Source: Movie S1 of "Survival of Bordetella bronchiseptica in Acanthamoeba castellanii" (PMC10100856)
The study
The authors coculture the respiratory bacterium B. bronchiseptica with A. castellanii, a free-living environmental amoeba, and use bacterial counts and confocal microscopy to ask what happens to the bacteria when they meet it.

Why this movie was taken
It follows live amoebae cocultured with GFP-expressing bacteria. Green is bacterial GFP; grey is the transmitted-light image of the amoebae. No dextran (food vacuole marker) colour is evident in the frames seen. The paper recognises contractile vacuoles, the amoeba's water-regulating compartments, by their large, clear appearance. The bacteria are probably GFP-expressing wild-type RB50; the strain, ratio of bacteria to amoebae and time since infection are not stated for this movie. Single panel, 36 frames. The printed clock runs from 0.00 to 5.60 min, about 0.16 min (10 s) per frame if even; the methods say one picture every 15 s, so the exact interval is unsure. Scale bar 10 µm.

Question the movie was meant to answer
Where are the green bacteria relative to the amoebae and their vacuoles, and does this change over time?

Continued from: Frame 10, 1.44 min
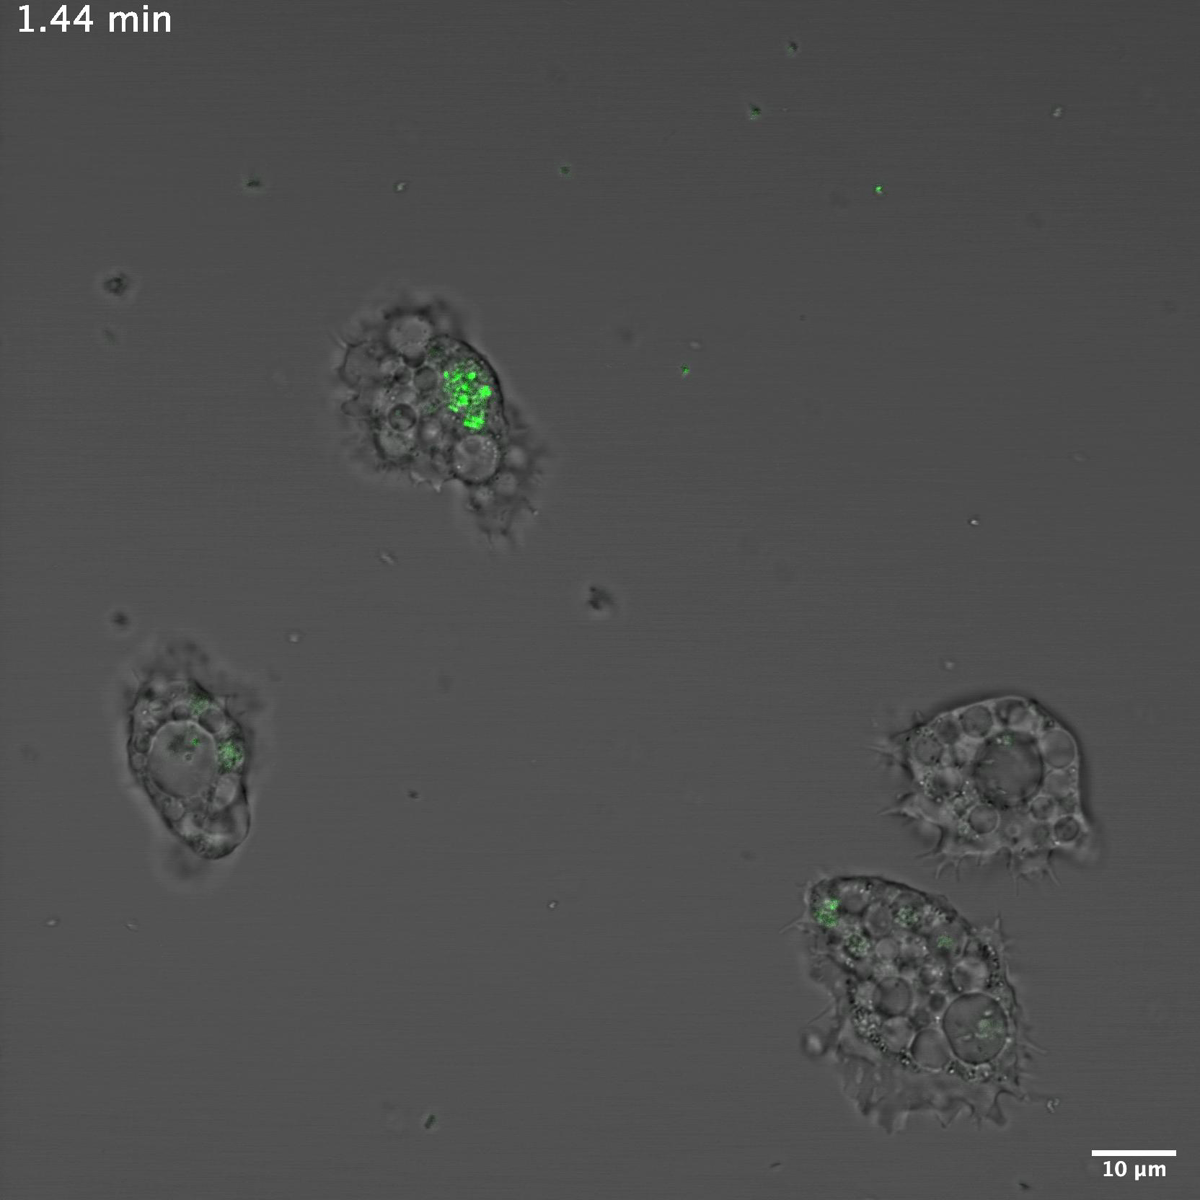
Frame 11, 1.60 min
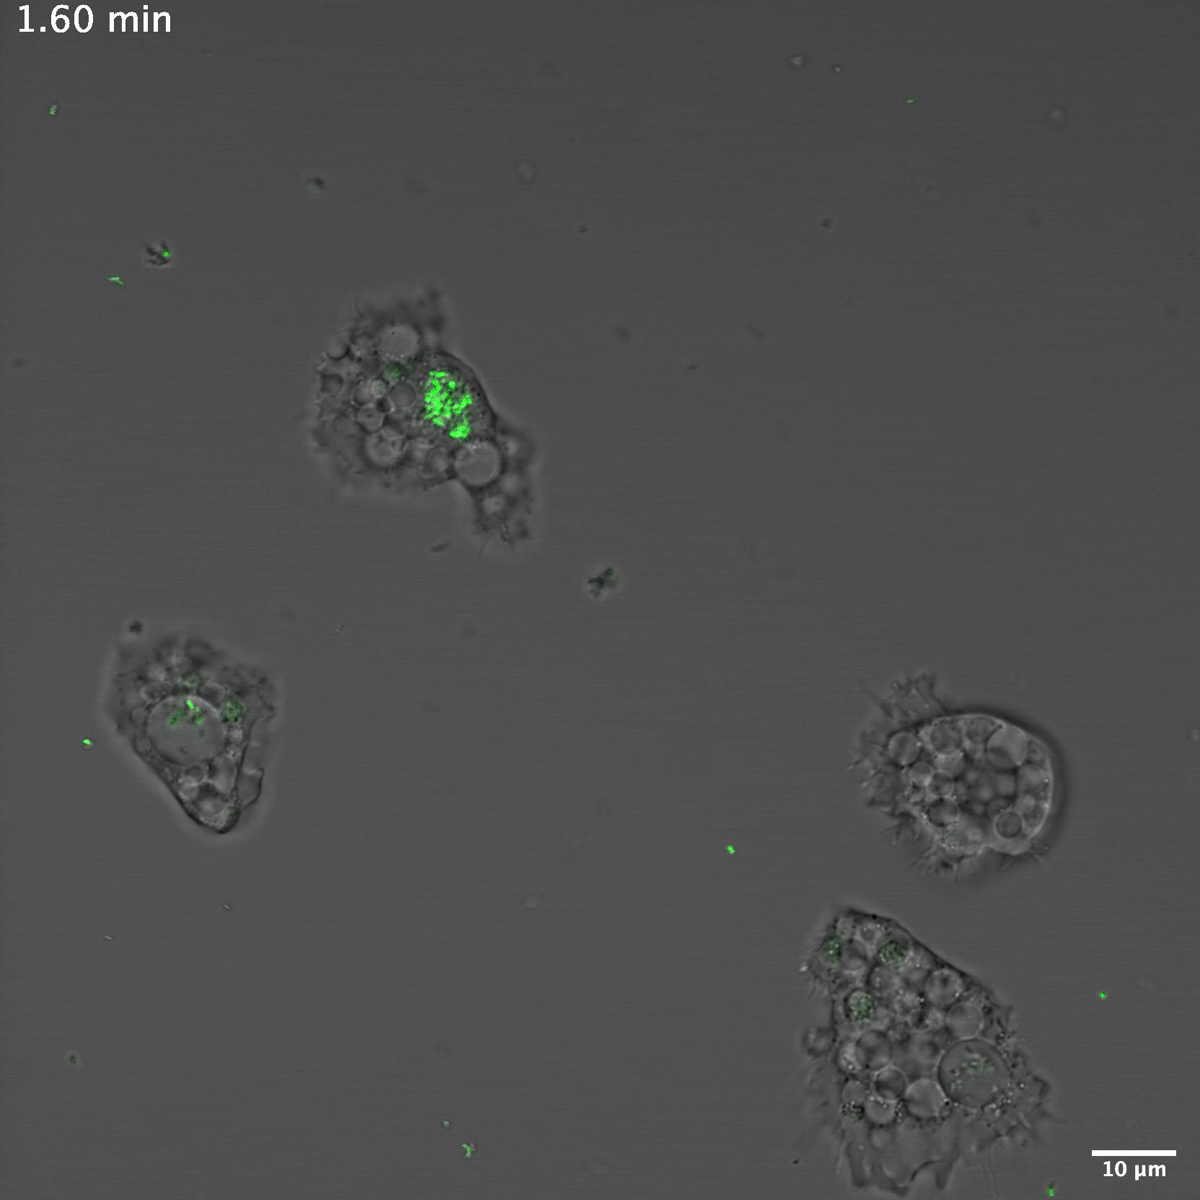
The upper of the two separated amoebae probably turns its large vacuole out of the optical section. The outline, about 9 µm wide 10 s earlier, is replaced by a crowd of small compartments, but they lie over a dark, blurred disc of about the old size, as an out-of-focus vacuole would leave, and the cell has just changed shape. Discharge is the main alternative: in Acanthamoeba, a contractile vacuole fuses with the plasma membrane to expel water, then reforms from small vesicles. Return at full size would favour focus, and slow regrowth would favour discharge. Free GFP-positive bacteria are now visible across the field, so none can be called expelled.

The three-lobed amoeba's large vacuole stays 8 to 9 µm wide, but a bright rod and several dimmer bacteria now lie near its wall facing the spreading front, confirming that bacteria persisted inside when faint.

The rounded amoeba advances about 3 µm on the side opposite its recent pseudopod, which narrows into a neck, suggesting it is changing direction. Its bacterial cluster is carried along unchanged. The lower amoeba extends its front while its rear tapers, and its vacuole stays full.

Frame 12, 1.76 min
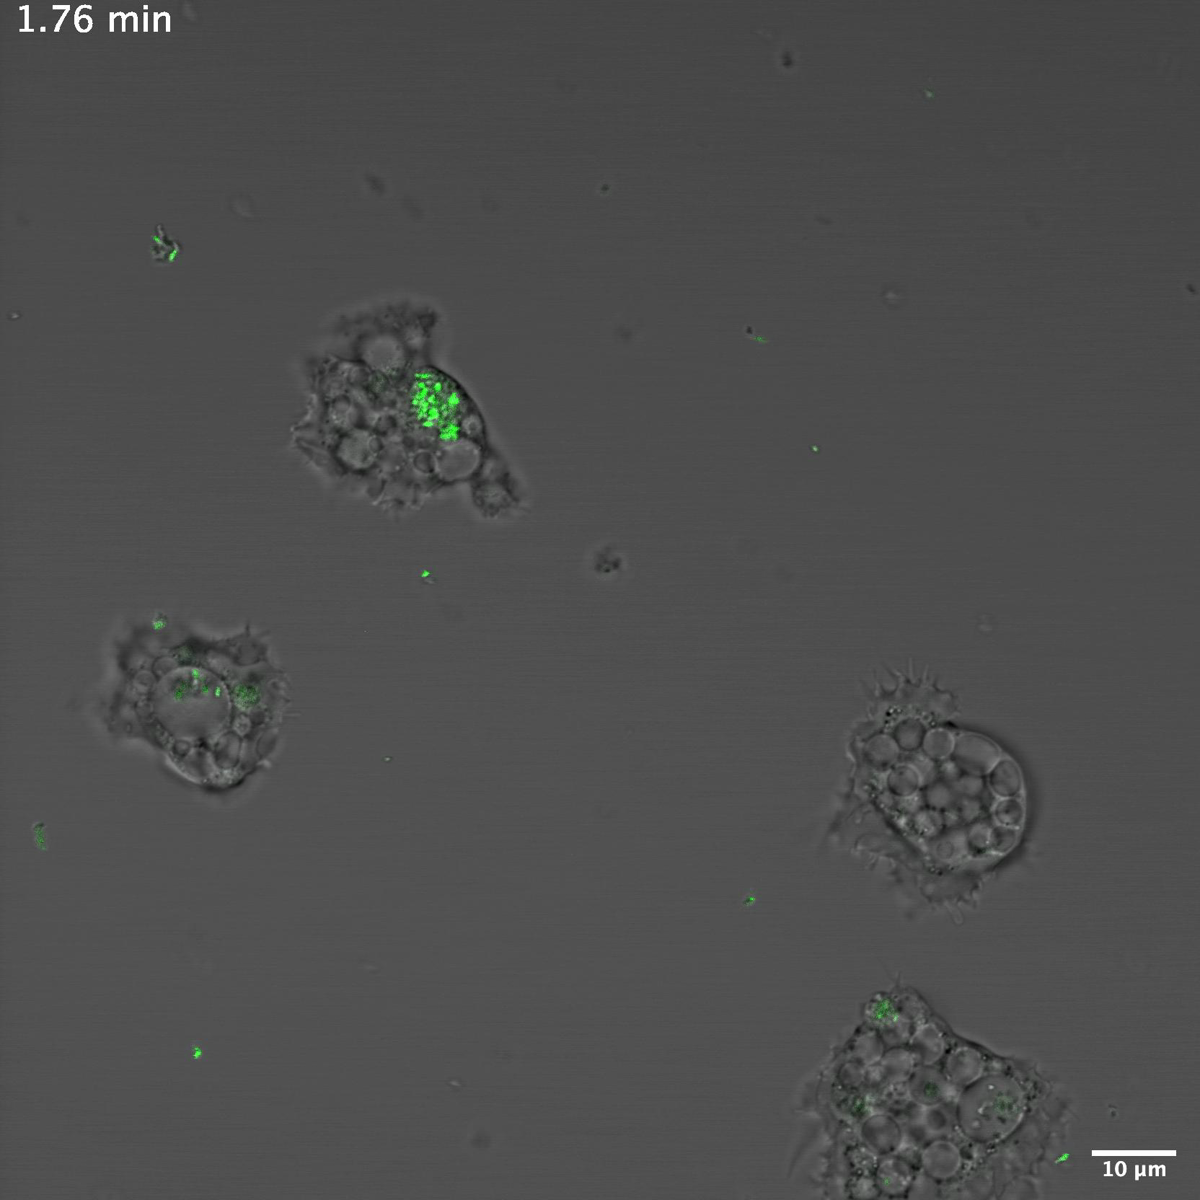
The amoebae mainly pull in their rears this interval, and the bacteria-bearing vacuoles travel with them intact. The three-lobed amoeba draws its pointed rear in by almost 5 µm and rounds up while its front broadens, and the lower amoeba's rear shortens by about 10 µm. Cortical actomyosin contraction is the probable cause.

In the three-lobed amoeba, the large vacuole stays about 9 µm wide. Its GFP-positive bacteria keep much the same arrangement by the front-facing wall, with one more rod now distinct. That suggests some are loosely held there, modifying my picture of wholly free movement. A small GFP-positive clump now lies at this cell's front margin, perhaps the dim particle nearby before; contact is possible, but no engulfment is visible.

The upper amoeba still shows only the crowd of small vacuoles, now more sharply outlined. With no refilling yet, its possible discharge remains undecided. The rounded amoeba continues forward, shortening its neck and carrying its bacterial cluster unchanged.

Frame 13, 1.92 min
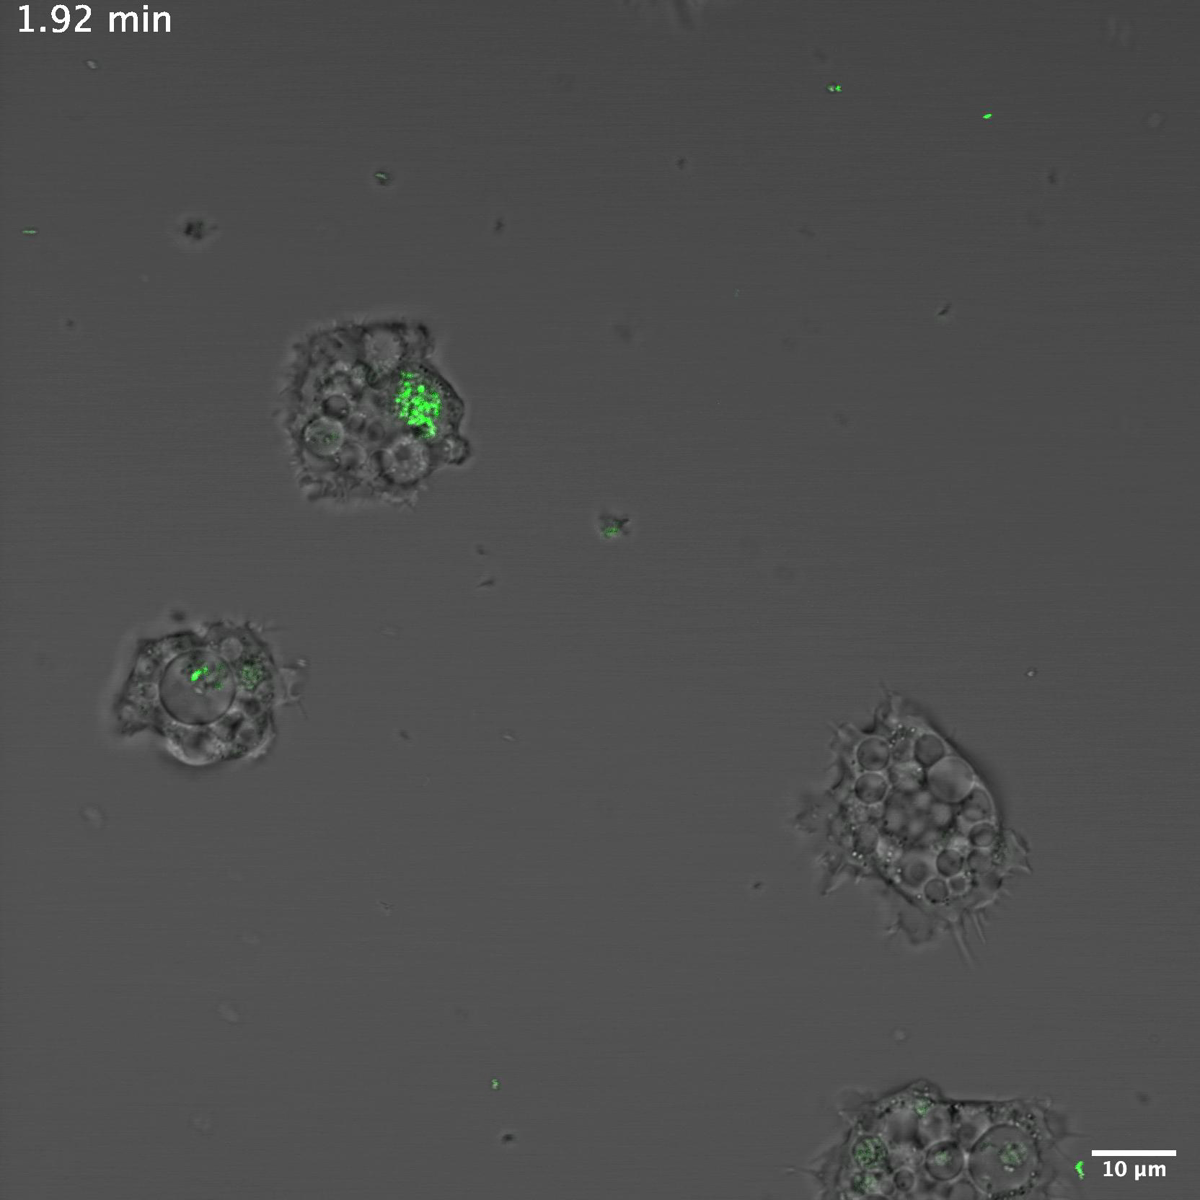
The amoebae are finishing a round of rear retraction. The rounded amoeba draws its pointed tail in by almost 10 µm, leaving a small knob, and the lower amoeba's tapered rear shortens by a similar amount as its vacuoles move forward, probably through cortical myosin II contraction. The rounded cell's bacterial cluster stays packed despite this squeeze, so contraction does not release it. Dim GFP now marks a clear vacuole on the cell's far side, more likely through a focus change than transfer from the cluster.

In the three-lobed amoeba, the large vacuole remains about 9 µm wide, but its brightest bacteria now lie well inside the lumen. This rearrangement within 10 s weakens my suggestion that they were held at the wall. The clump at its margin no longer shows GFP, with only a dark particle nearby, so uptake is unsupported.

The upper amoeba lengthens and extends thin acanthopodia, but its small vacuoles have not rebuilt a large one, leaving discharge unconfirmed.

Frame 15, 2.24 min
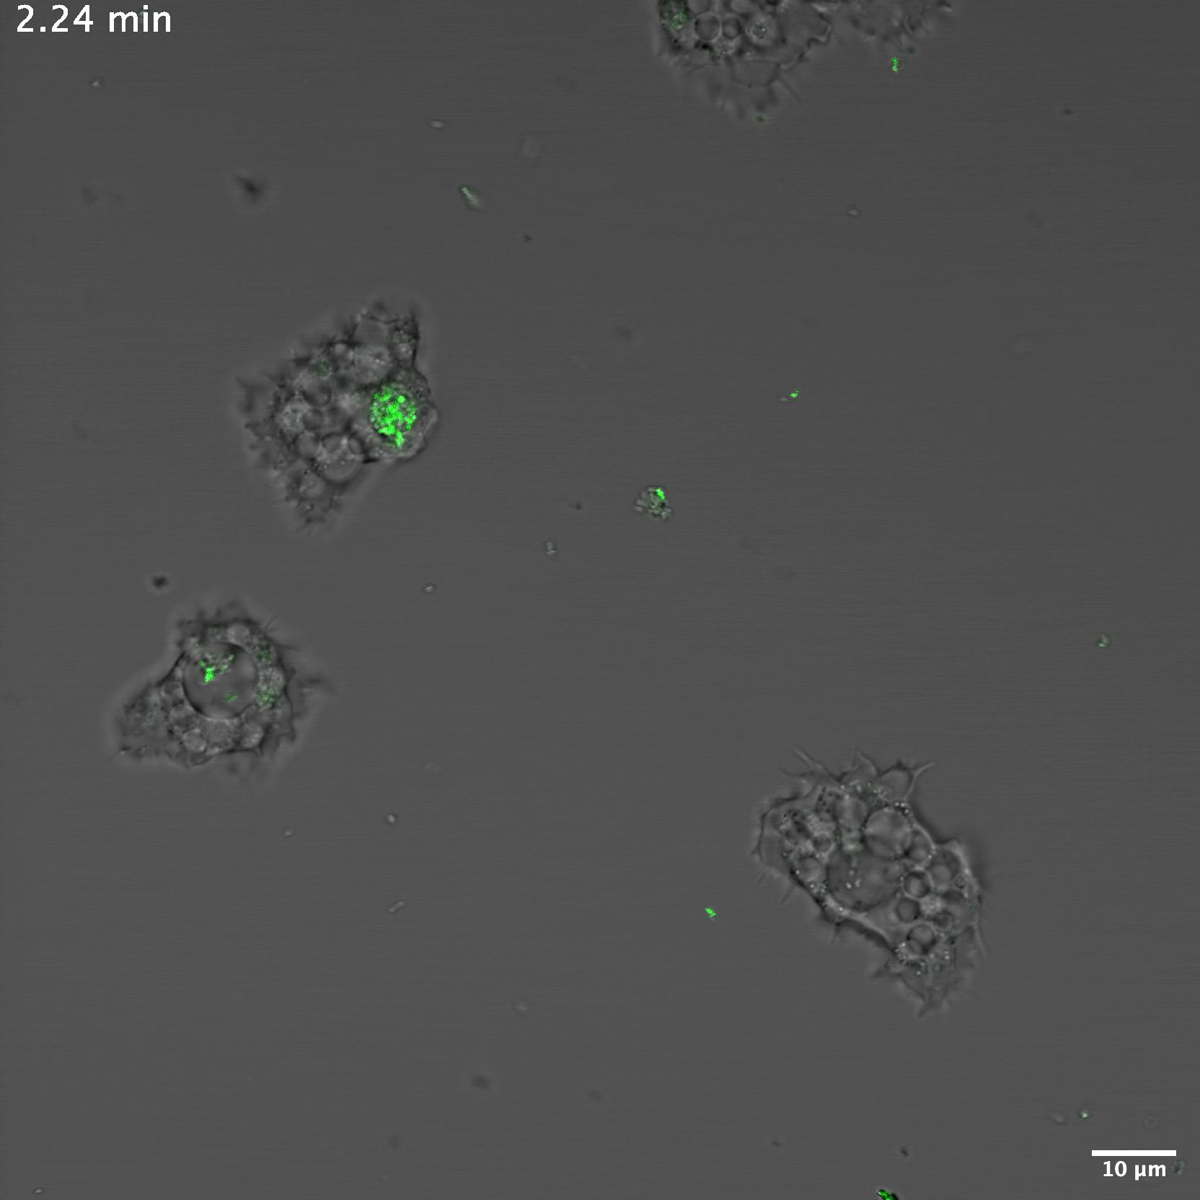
The upper of the two separated amoebae shows a large vacuole again, about 8 µm wide with faint specks inside, where small compartments had been crowded over a dark disc. It appears at nearly full size within about 10 s and holds specks like those seen before it vanished. This supports the reading that the same vacuole has come back into the optical section. Rapid fusion of the small vesicles remains possible, but no small growing vacuole is seen on the way.

The rounded amoeba absorbs its tail knob and spreads its opposite side into a wide, spiny front, probably by actin assembly. Its GFP-positive cluster stays about 5 to 6 by 7 to 8 µm in a rounded bulge at the rear, showing that the bacteria are retained through this reshaping.

In the three-lobed amoeba, the bacteria scatter and then regroup within the still 9 µm vacuole, with one lying apart, supporting movement in its fluid. The cell also broadens a lobe on the side opposite its spiny front. The lower amoeba has left view.

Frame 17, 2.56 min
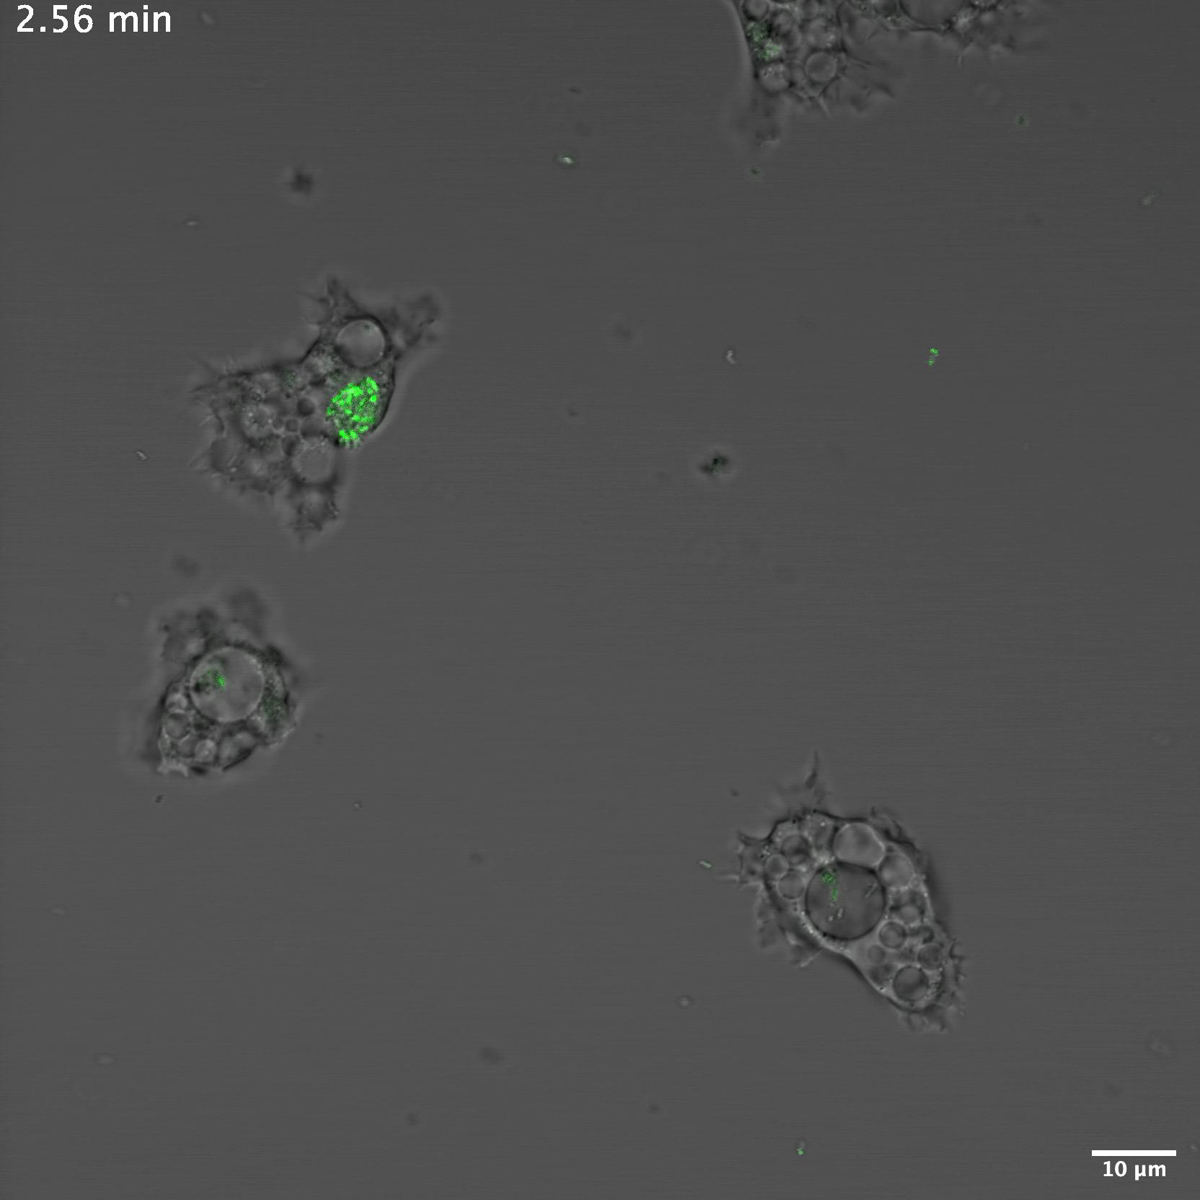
The upper of the two separated amoebae now clearly holds GFP-positive bacteria in its large vacuole. A short line of rods or specks replaces the faint specks, while the vacuole outline widens from about 8 to 10 µm, most of it within the first 10 s. That favours the original vacuole moving fully back into the optical section with its contents over a new one fused from small vesicles, although some filling may add to the widening.

The rounded amoeba pushes a new spiny lobe, soon forked, beyond its bacterial cluster, probably by actin assembly. A bacteria-free vacuole about 6 µm wide sharpens at the lobe's base, through streaming or focus, with no clear filling. The rear bulge flattens and the cluster elongates slightly against the cell margin, but no rods are seen leaving.

The three-lobed amoeba withdraws its recently broadened lobe by about 4 µm and protrudes at its upper end, so that lobe did not become a lasting front. Its vacuole stays about 9 µm wide with fewer bacteria visible, most likely because they moved out of focus.

